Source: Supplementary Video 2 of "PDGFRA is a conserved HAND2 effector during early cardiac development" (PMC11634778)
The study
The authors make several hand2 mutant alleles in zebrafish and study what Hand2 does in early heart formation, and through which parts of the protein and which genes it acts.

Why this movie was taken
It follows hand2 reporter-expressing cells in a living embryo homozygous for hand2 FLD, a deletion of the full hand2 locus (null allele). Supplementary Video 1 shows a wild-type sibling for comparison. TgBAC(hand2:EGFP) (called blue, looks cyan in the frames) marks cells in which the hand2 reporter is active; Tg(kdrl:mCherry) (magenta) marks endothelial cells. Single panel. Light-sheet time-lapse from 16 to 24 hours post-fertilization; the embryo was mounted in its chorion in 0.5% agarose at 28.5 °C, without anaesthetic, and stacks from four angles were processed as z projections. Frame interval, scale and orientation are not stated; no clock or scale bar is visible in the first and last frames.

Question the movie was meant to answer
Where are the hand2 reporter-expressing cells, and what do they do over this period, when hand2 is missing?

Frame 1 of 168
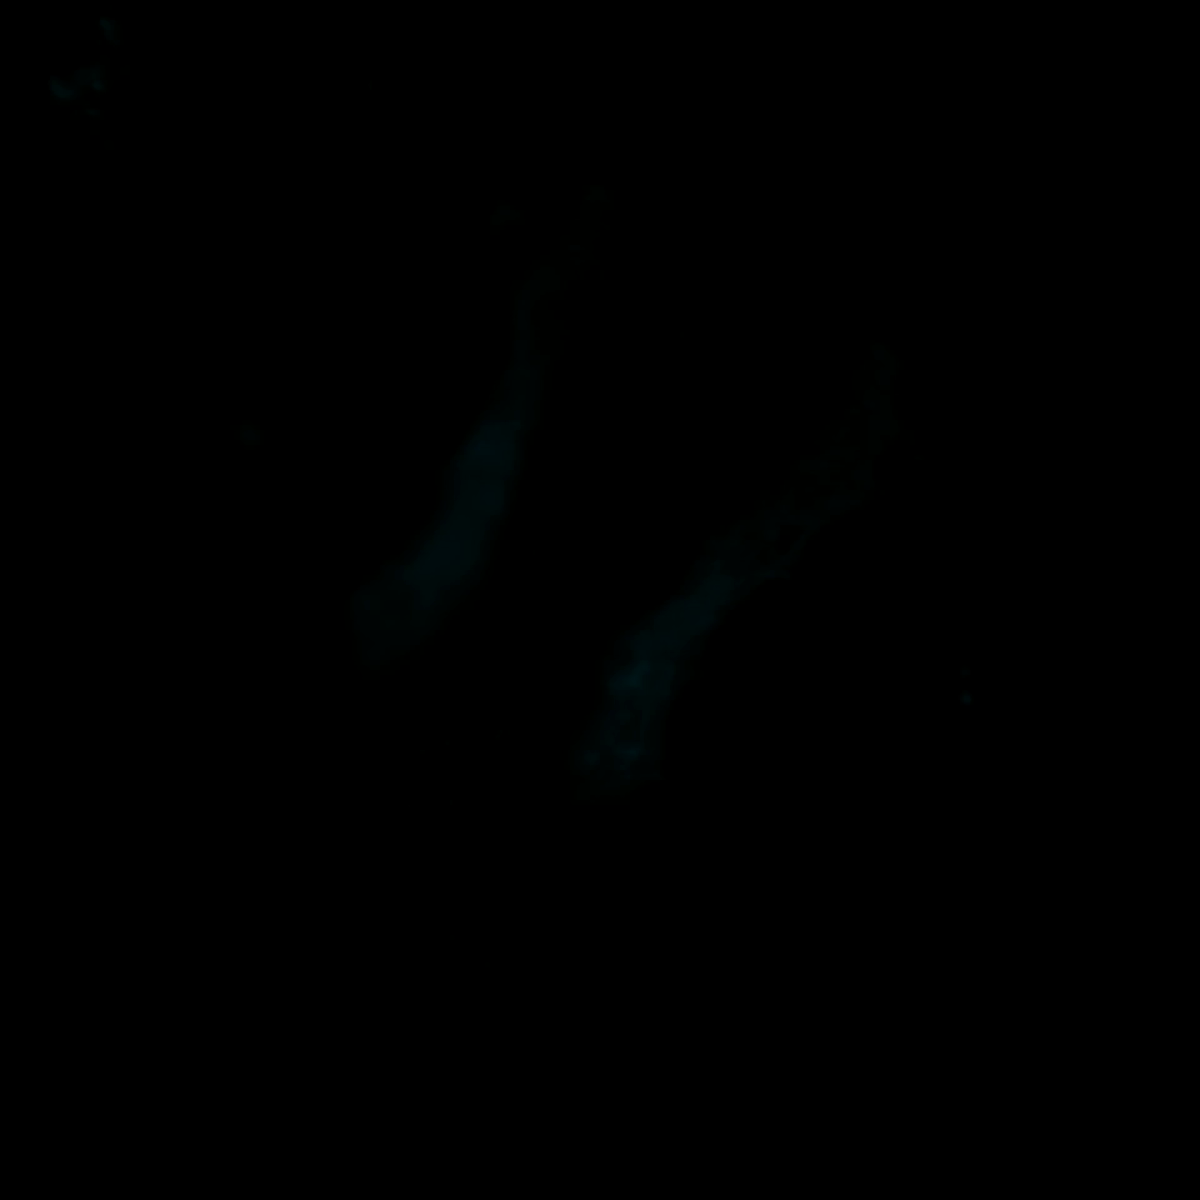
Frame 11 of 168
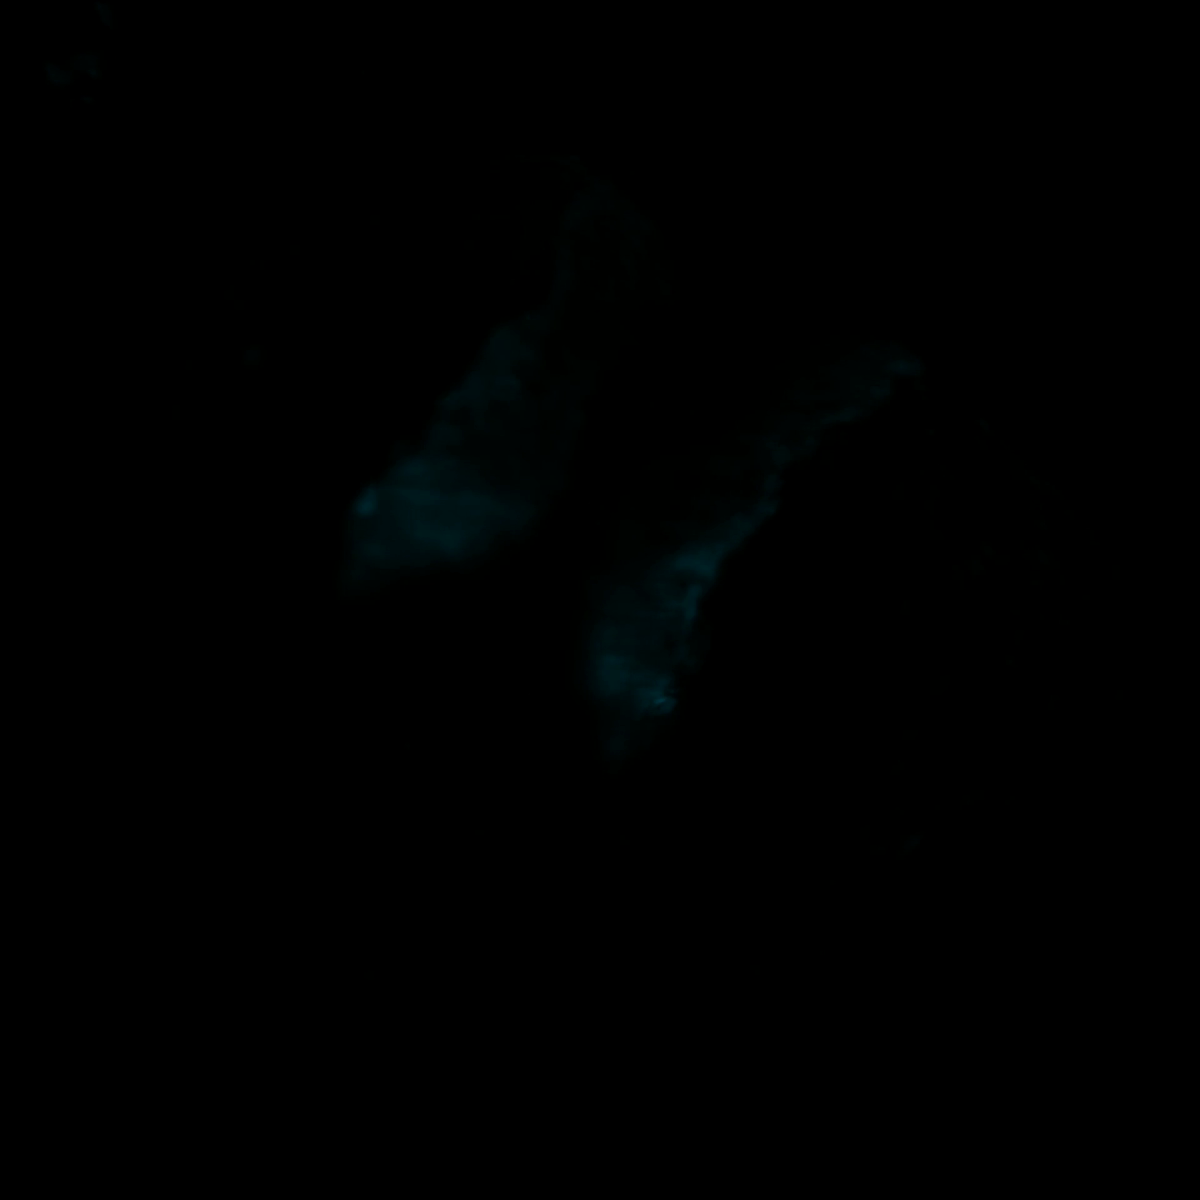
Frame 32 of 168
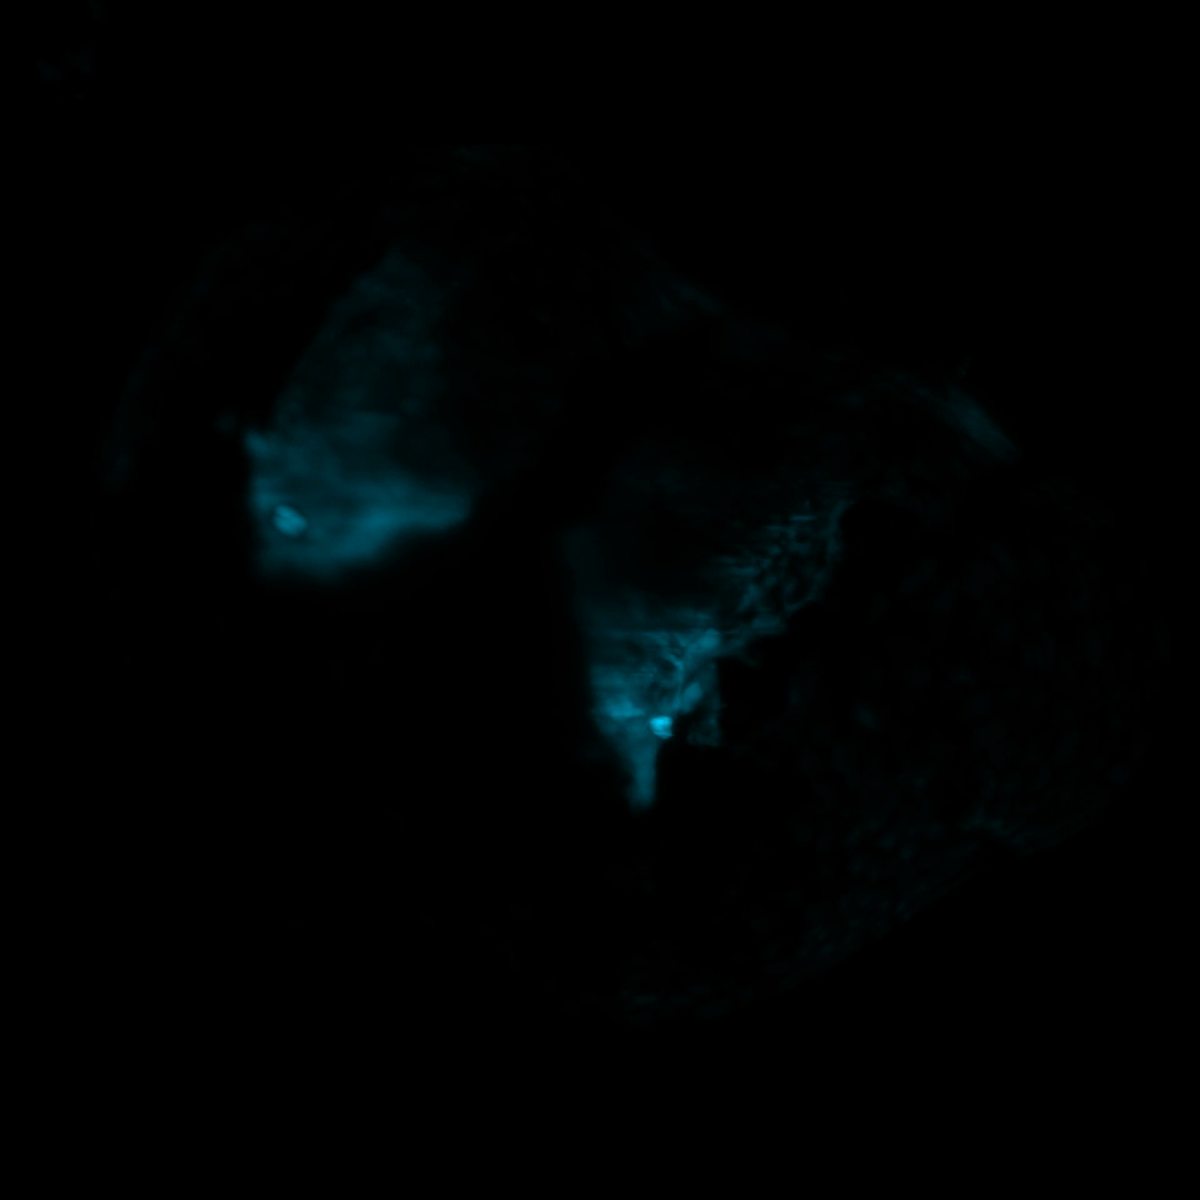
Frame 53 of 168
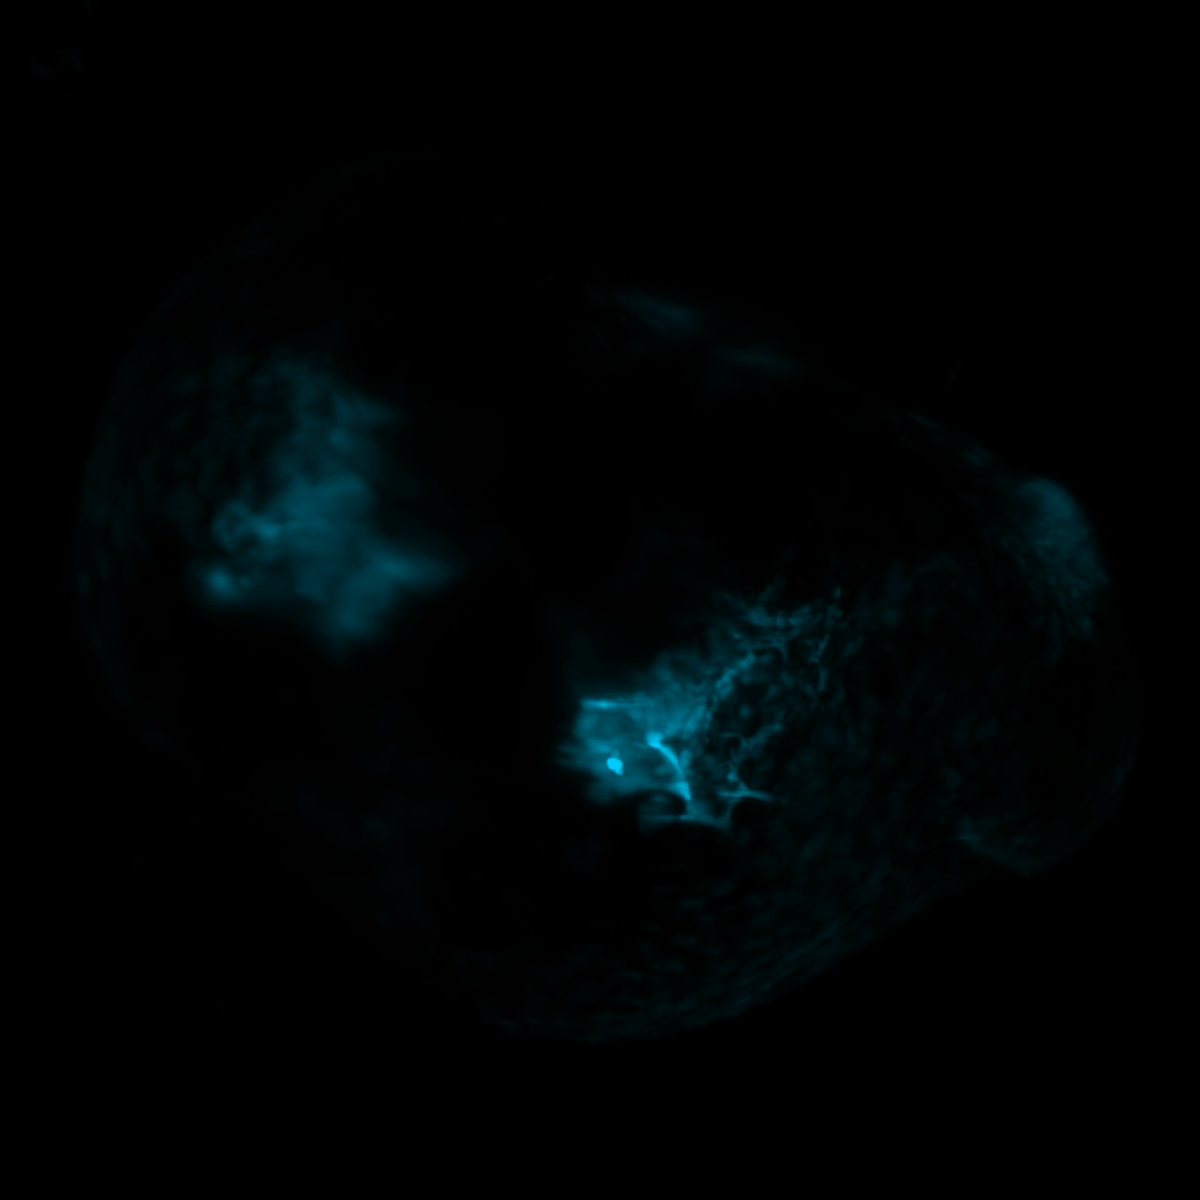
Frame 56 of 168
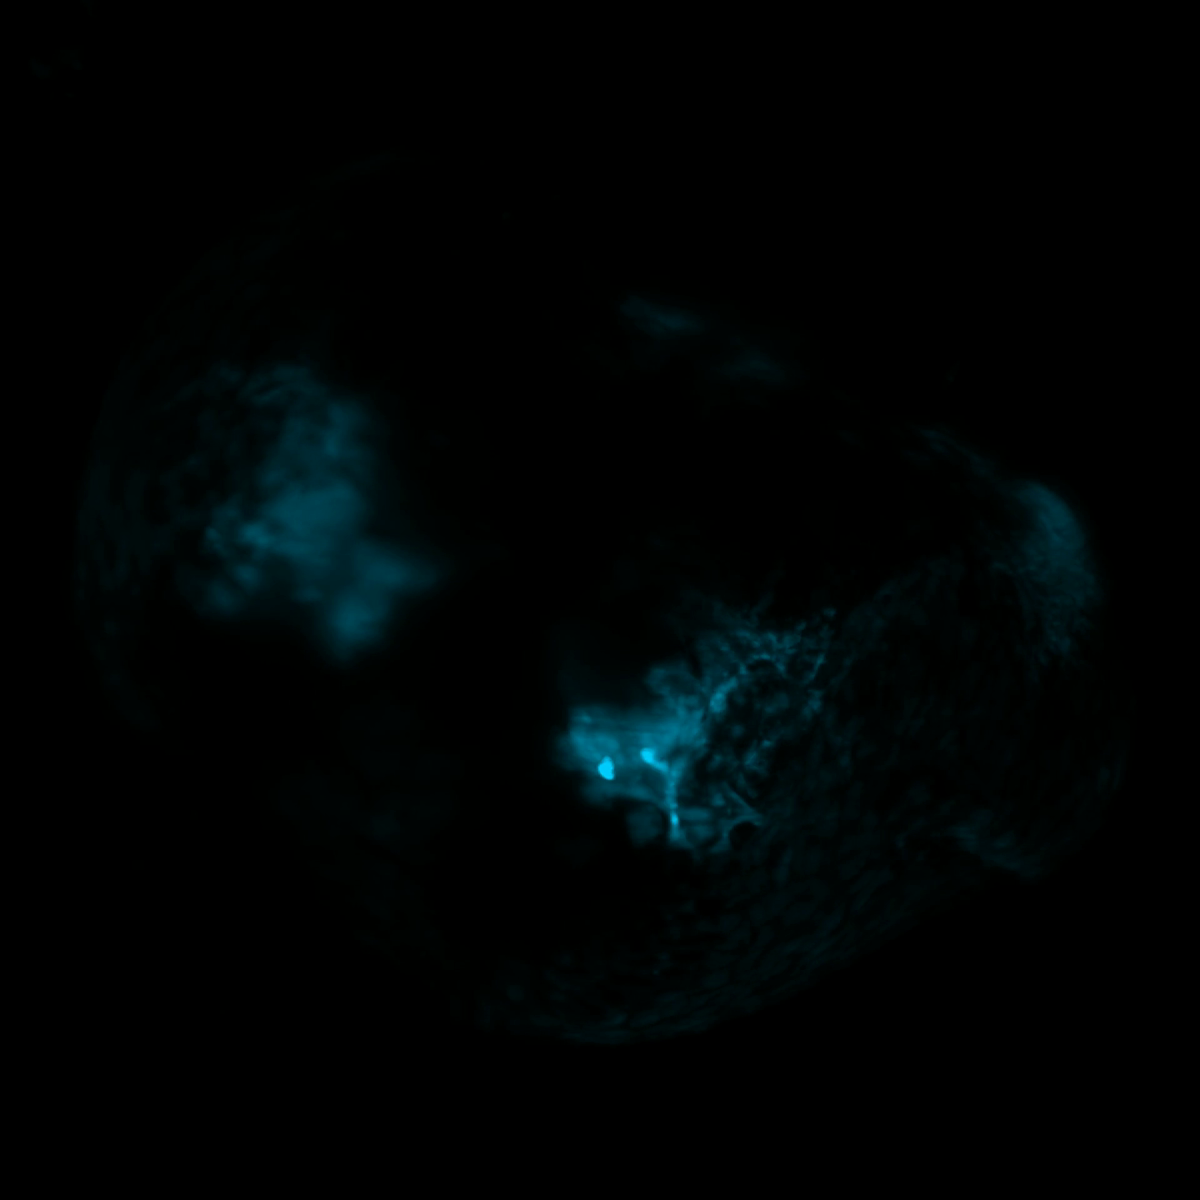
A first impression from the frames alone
Medial approach starts on time without Hand2, then stops abruptly and reverses. Seen: the bands broaden toward each other early (frames 1-10), the gap then stops closing, and by frames 15-32 the bright cores lie further apart. Known: hand2 mutants fuse poorly. Inference: convergence may have an early, Hand2-independent spreading phase and a later phase, from roughly 17.5 hpf, that needs Hand2 for traction, polarity or matrix clearance. A phase-specific need says more than a general 'failed migration'. Alternatives are tilt in a z projection, or faint medial cells crossing the detection threshold as EGFP rises.

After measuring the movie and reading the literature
Heart fields without Hand2 approach, then stall
In the one filmed zebrafish embryo lacking Hand2, the two groups of reporter-labelled, heart-region cells first draw closer, then within roughly an hour stop closing the gap while much of each group spreads sideways, resembling what is already published for embryos lacking Hand2's target pdgfra.

In a normal zebrafish embryo, left and right sheets of heart-forming mesoderm move to the midline and fuse. The source paper says hand2-null reporter cells fail to do so and dates the cardiomyocyte defect to 20 hpf. The first reader saw an on-time approach, an abrupt stop and a reversal. What follows rests on one mutant and one sibling; whether it repeats cannot be tested.

Both movies were rotated to the embryo axis and measured alike. The approach is real: 5 of 5 body-axis windows close by over 20%, and outer edges shift in as well. Whether it is on time depends on the measure. Median gaps match the sibling over the first four frames (194 to 132 px against 184 to 130), but at the narrowest point wild type pulls ahead from frame 3 (92 against 120 px). A mutant that is slower throughout is therefore not excluded.

The stall is clear. Wild type fuses by frames 10-12; the mutant median bottoms at frame 7, with fitted breaks at frames 5-6, about 16.6-17 hpf if frames are evenly spaced. It is not abrupt or synchronous: minima run from frame 4 to 12 along the axis.

The reversal is partial. Gaps widen in 5 of 5 windows at a relative threshold and 4 of 5 at a fixed one, and centroids separate from 214 to 368 px. At the closest place the gap merely stays near 100 px. Wild-type fields also widen, and lateral hand2:EGFP cells are known to spread over the yolk as mesothelial progenitors (PMC8967825). Much of the reversal is probably that ordinary stream; the reporter cannot identify the cells. Changing axis or threshold does not remove the pattern, and nearby endothelial cords stay evenly spaced, so simple tilt is disfavoured. At heart level the endothelium parts too, then returns to the midline without the EGFP cells; cause and effect are untested.

An early phase less dependent on Hand2 followed by one that needs it is thus plausible, not proven, and not new in kind. In pdgfra mutants hand2 domains are normally spaced until 15 somites, then stay apart (PMC5298878). The source paper links Hand2 to pdgfra by 16 hpf and restores midline migration with it. That this stall is the pdgfra stall is inference; traction and matrix clearance were not tested.

What remains as new is a provisional time: reporter fields diverge from wild type about three hours before 20 hpf, the earliest stage in Fig. 1c. Medial gaps in staged hand2 siblings at 10-18 somites would decide between stall and slowness.

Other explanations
1. Slower convergence from the start, 25%: supported by the narrowest-gap comparison; against it, matching median gaps over frames 1-4 and the later halt or widening. Not excluded; needs staged embryos before 16 hpf, which the movie does not cover.
2. Mesothelial/pericardial and fin-field cells moving outward, 65% as main contributor to the 'reversal' (compatible with the best explanation): PMC8967825 describes hand2:EGFP cells sprawling laterally while medial cells converge, and WT widens too. Against: it does not explain the missing medial closure; cell identity untested.
3. Tilt, roll or changing projection, 15% for the widening, less for the stall: view pitch differs between movies and the midline drifts left about 35-40 px. Against: 28/30 axis/threshold/window combinations still widen, and endothelial cords just behind the heart keep about 128-159 px separation (one 235 px peak-switch outlier at frame 20) while EGFP centroids separate. Local yolk curvature not excluded.
4. Rising EGFP and thresholding, 5%: mean green rises about 15-fold, but that pushes edges inward; fixed and relative thresholds agree. It does bring up a dim medial sheet at level 3 after frame 20.
5. Endothelium carrying the fields outward, 15%: in the mutant the heart-level cords part about 148 to 251 px (frames 8-28) and return to 142 px by frame 56 without the EGFP cells. In WT the heart-level endothelium shows no such parting by eye, not measured. Direction of cause untested.

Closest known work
Nearest, opened: PMC5298878. Same: normal early spacing of hand2 domains, divergence after 15 somites, cells moving away from the midline, same medial-edge measure. Differs: pdgfra mutant, many embryos, tracked cells. Left as new: only that a hand2-null embryo shows a similar sequence, with an approximate time.
PMC10651176 (opened): PI3K inhibition slows and misdirects medial movement, with convergence affected as early as 10 somites; an example of the 'slow from early on' rival.
PMC8967825 (opened): hand2:EGFP cells spread laterally while medial cells converge; hand2 mutants have perturbed mesothelial migration. Accounts for the outward part; no heart-gap time course in the passages read.
PMC11634778 (source, opened): endpoint failure and Hand2-pdgfra link.
PMC10560569 (abstract only): delayed convergence in wnt9 mutants.
No hand2-null gap time course appeared in the searches; older paywalled hands-off papers could not be read, so absence is not established.

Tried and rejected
Spliced or repeated frames: frames 1-56 run continuously. Saturation cannot set the stall: maximum below 100 through frame 15. Peak-to-peak separation at heart level: ridge switches position. Row-wise level 3 after frame 20: dim sheet reaches the midline search point. Patch tracking: weak support only. WT frame 28 at level 4 is a segmentation error. My first draft said wild-type speed and that uniform slowness was rejected; the narrowest-gap data do not allow either. Synchronous, abrupt stop: rejected, minima run from frame 4 to 12.

